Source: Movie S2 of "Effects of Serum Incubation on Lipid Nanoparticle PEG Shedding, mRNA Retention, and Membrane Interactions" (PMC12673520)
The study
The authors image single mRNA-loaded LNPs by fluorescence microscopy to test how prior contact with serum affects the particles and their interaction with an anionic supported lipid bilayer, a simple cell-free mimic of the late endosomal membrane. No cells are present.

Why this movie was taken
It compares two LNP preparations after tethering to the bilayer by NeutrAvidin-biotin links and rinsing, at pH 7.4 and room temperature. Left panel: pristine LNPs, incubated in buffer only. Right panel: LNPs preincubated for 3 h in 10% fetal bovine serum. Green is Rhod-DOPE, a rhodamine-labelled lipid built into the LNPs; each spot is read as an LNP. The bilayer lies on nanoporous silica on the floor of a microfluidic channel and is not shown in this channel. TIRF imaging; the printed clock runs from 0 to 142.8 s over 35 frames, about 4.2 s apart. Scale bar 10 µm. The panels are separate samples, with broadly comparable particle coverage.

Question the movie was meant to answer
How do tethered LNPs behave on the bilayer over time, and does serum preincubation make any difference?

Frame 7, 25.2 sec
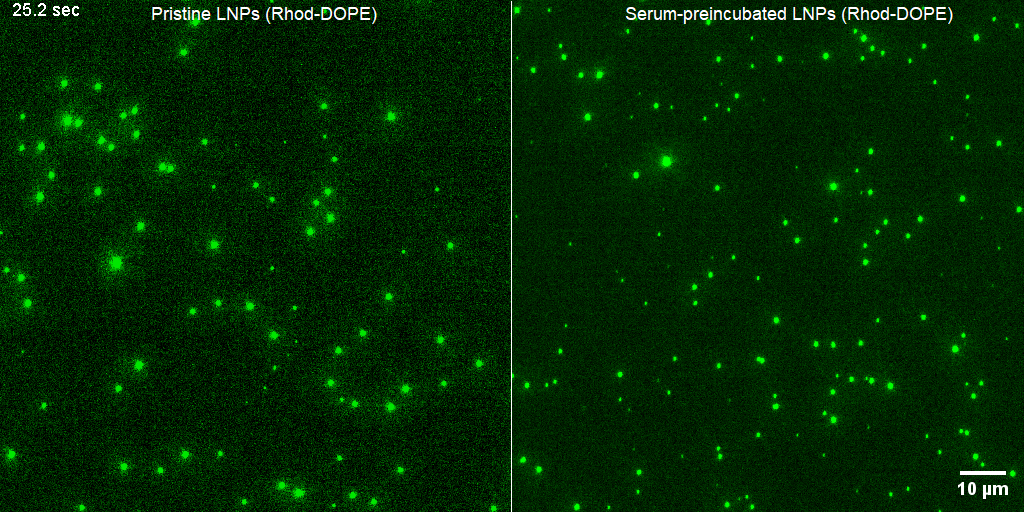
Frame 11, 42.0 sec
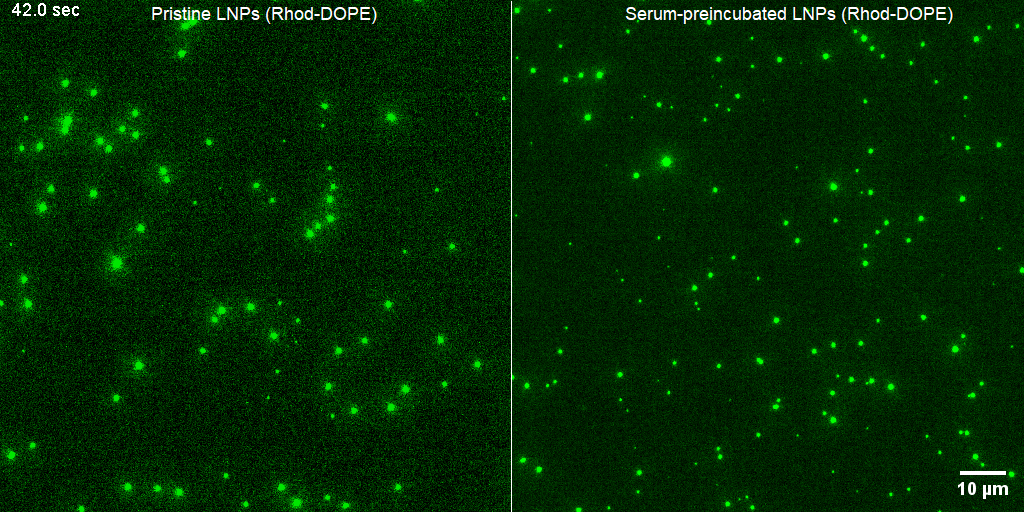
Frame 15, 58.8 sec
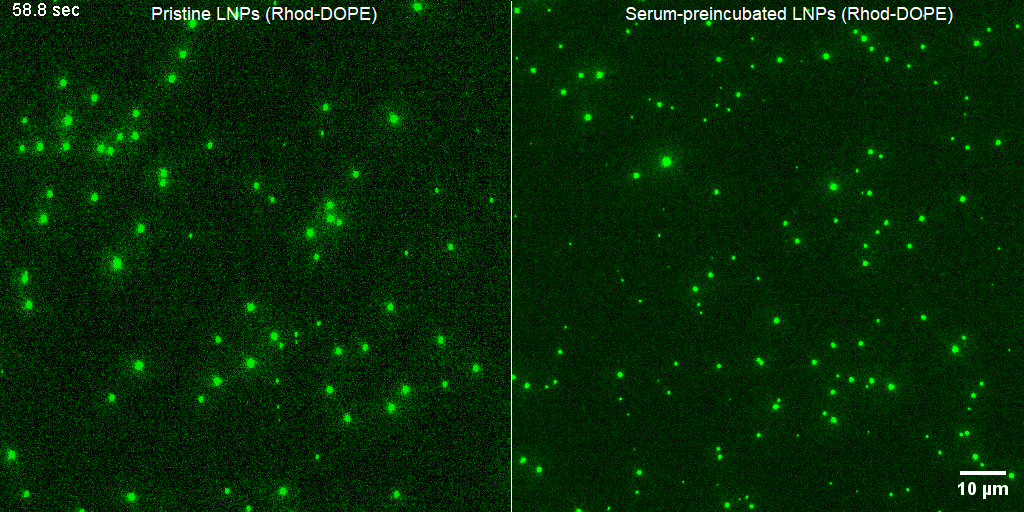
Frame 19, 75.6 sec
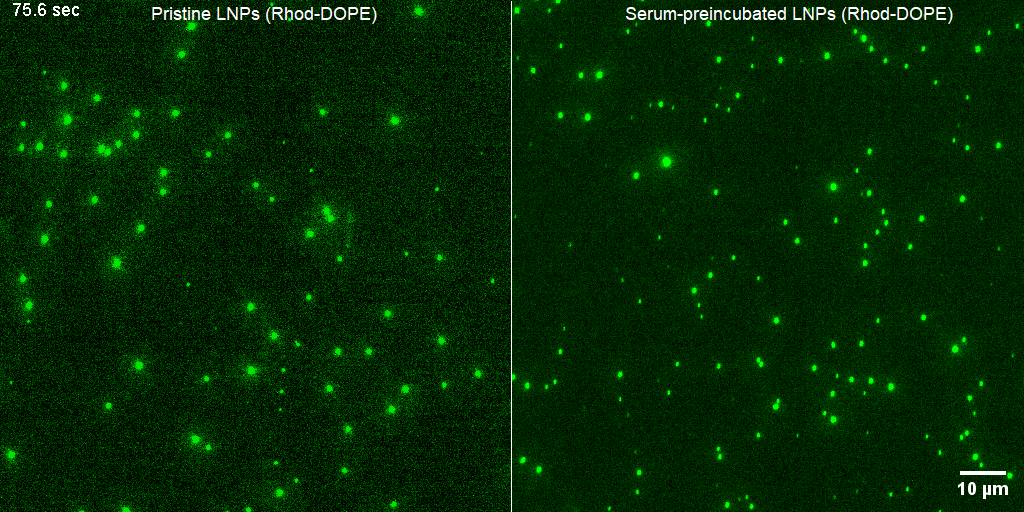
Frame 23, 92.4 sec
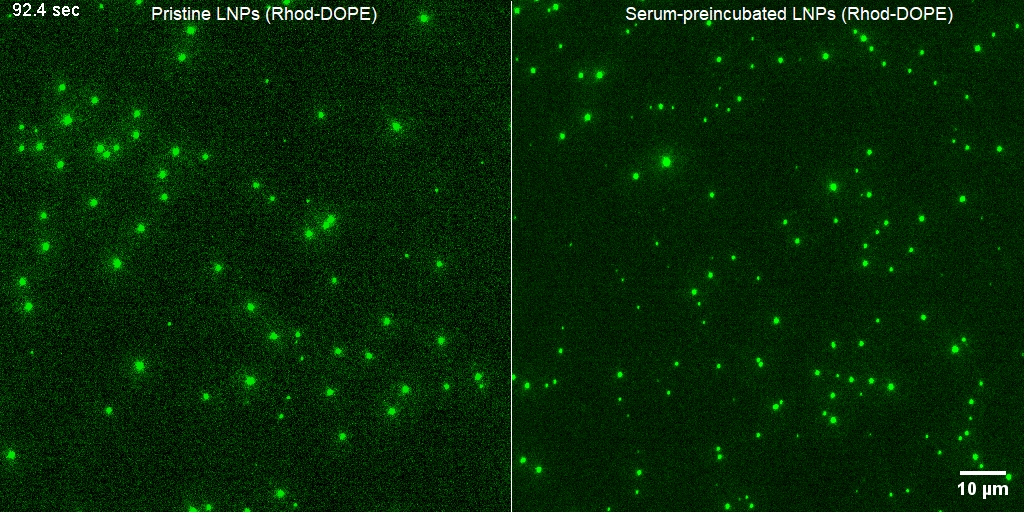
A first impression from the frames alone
Serum seems to switch LNPs off rather than slow them all: the few mobile ones slide at pristine-like speed. Frames: most serum-preincubated LNPs stay put, but one that I followed crossed about 70 µm at about 0.6 µm/s, passing stationary neighbours without stopping. Inference: a uniformly stickier surface or uniformly weak flow would slow everyone. A nearly bimodal result suggests a particle either acquires a strong contact or escapes it, for example through uneven protein corona, uneven loss of PEG-lipid, or particles that never picked up serum protein. It also shows the bilayer along that path supports sliding, so a wholly immobile membrane cannot explain the fixed majority.

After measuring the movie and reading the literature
Serum slows tethered lipid nanoparticles unevenly, not switch-like
One serum-treated nanoparticle really does glide as fast as the fast untreated ones, but only 6 of 39 moving serum-treated particles reach even the typical speed of moving untreated ones, so in this one pair of samples serum mostly slows particles, by very different amounts, rather than switching some off and sparing the rest.

What is missing comes first. No corona signal, measured flow, serum dose series or second sample exists in these files, so the cause of immobility is untested, and all counts come from one sample per condition.

A lipid nanoparticle linked to a fluid membrane is pushed along by buffer flow at a speed set by its drag. Most pristine particles move; most serum-treated ones do not. The first reader saw one serum particle glide like a pristine one and proposed that serum switches particles off and spares the rest.

The glider is real: 78 µm at 0.59 µm/s without a pause, skirting fixed neighbours. The membrane there is fluid. It is not typical: 101 of 147 serum tracks lie below 0.005 µm/s against 19 of 94 pristine, and only 6 of 39 moving serum particles reach the pristine moving median. Above the noise floor there is no second mode, using a test that finds simulated ones.

If serum only switched particles off, survivors would keep pristine speeds; that model fits worst. If serum slowed everything by one factor, the distributions would match after rescaling; that fits poorly too. Slowing by unequal amounts fits. Whether this includes a separate pinned class cannot be told: a mixture of pinned and slowed particles, and a single broadened distribution, fit equally in this movie, and the larger field leans to the second.

Weak flow is unlikely: drift divided by sideways diffusion, which gauges the pull, has a similar median in both conditions, though the fastest few serum particles and the summed ratio deviate somewhat. Mobility mostly persists (rank correlation 0.88 pristine, 0.52 serum), but 1 of 14 fast serum and 2 of 29 fast pristine tracks changed from or to near rest. One comparison went the other way: counting only the 13 serum tracks above 0.05 µm/s, the slowing is not significant (p=0.07).

Movies S5 and S6 are not replicates: Movie S2 is a crop of their opening. Outside the crop, 345 serum and 190 pristine particles show the same slowing, with none and nine respectively above 0.3 µm/s.

The paper plots the diffusion constants in Figure 1d, a broad serum peak shifted left with a shoulder inside the pristine range, and suggests a weak attraction after protein coating. Variable contact number is known to spread the mobility of tethered vesicles. The switch claim should be dropped. The unevenness is real in these samples and largely visible in the published figure.

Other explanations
1. Pure switch, the first reader's reading (about 5%). For: a few serum LNPs near 0.6 µm/s; large fixed fraction. Against: 6 of 39 mobile serum LNPs reach the pristine mobile median; worse fit everywhere tested; simulated true switching gave scale about 1 (5th percentile 0.61-0.82), not 0.2.

2. Uniform slowing by one factor (about 7%). For: the paper describes a shift. Against: worse by 4-23 log units. The gap is smallest in S2 at a 0.01 µm/s floor (4.1, against a simulated null 95th percentile of 2.9).

3. Weaker flow in the serum channel (about 5% as the main cause). Against: similar pull gauge; uniform weaker flow is a scaling and fails as in 2. Flow rate during S2 was not found in the text, so this is inferred.

4. Immobile or defective bilayer (<5% as sole cause). Against: the slider's path; reported FRAP immobile fraction 0.09. Local defects under fixed particles cannot be excluded.

5. Tracking or display artefact (<3%). Stage jump corrected; frame 1-3 cohorts used. The common 4.2 s clock seems to be about 4.55 s (pristine) and 3.9 s (serum) by the S5/S6 clocks, too small to matter.

6. Tether number as the main source of drag differences (about 15%; overlaps the best explanation). For: known for tethered vesicles. Against: biotin in serum should give fewer tethers (inference).

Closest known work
- PMC12673520 (source, opened) is nearest: the same samples, the shift and the broad overlapping distributions of D. Left over here: drift speeds, rejection of pure switching and of a single scaling factor.
- PMC8517973 (opened, passages): flow-driven tethered vesicles; velocity and diffusivity grouped by tether number (1, 2, >=3). Same physics of variable contact number; no serum or LNPs.
- PMC5036154 (opened, passages): two-dimensional flow nanometry, basis of the drift/diffusion gauge. No serum.
- PMC11363135 (opened, passages): LNPs and mRNA on an anionic bilayer with high and low mobility, low diffusivity of mRNA read as multiple contact points. No serum.
- PMC9798854 (opened, passages): serum corona alters LNP binding and collapse on an endosomal mimic; no lateral-mobility distribution in the passages read.
- PMC9412947 (opened, passages): corona heterogeneity on single silica particles; no membrane mobility.

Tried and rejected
- My earlier reading of a separate pinned class in addition to slowing: withdrawn as a required feature, because a broadened distribution fits as well or better.
- My earlier statement that no particle changes state: softened (1 of 14 serum, 2 of 29 pristine by regression).
- Two-component fit of log speed: its preference in serum comes from clipping at the floor and disappears above it.
- S5/S6 as replicates: rejected, S2 is a crop of them.
- mRNA loss as predictor of immobility: negligible.
- Brightness (size proxy): rho -0.36 pristine, -0.08 serum, so serum immobility is not simply the brighter particles.
- Position across the field: weak correlation with speed in serum (rho 0.20, p=0.013), none in pristine; not pursued, and it leaves some room for a local surface effect.
- First S5/S6 run failed on an array-size error, repeated.
- Absolute scale: densities by the printed bars are about 2.4-fold below the stated coverages in both conditions (counts); dim particles or a bar error, ratios unaffected.
- Tests that cannot be run: corona label, measured flow, serum dose, LNPs without biotin.

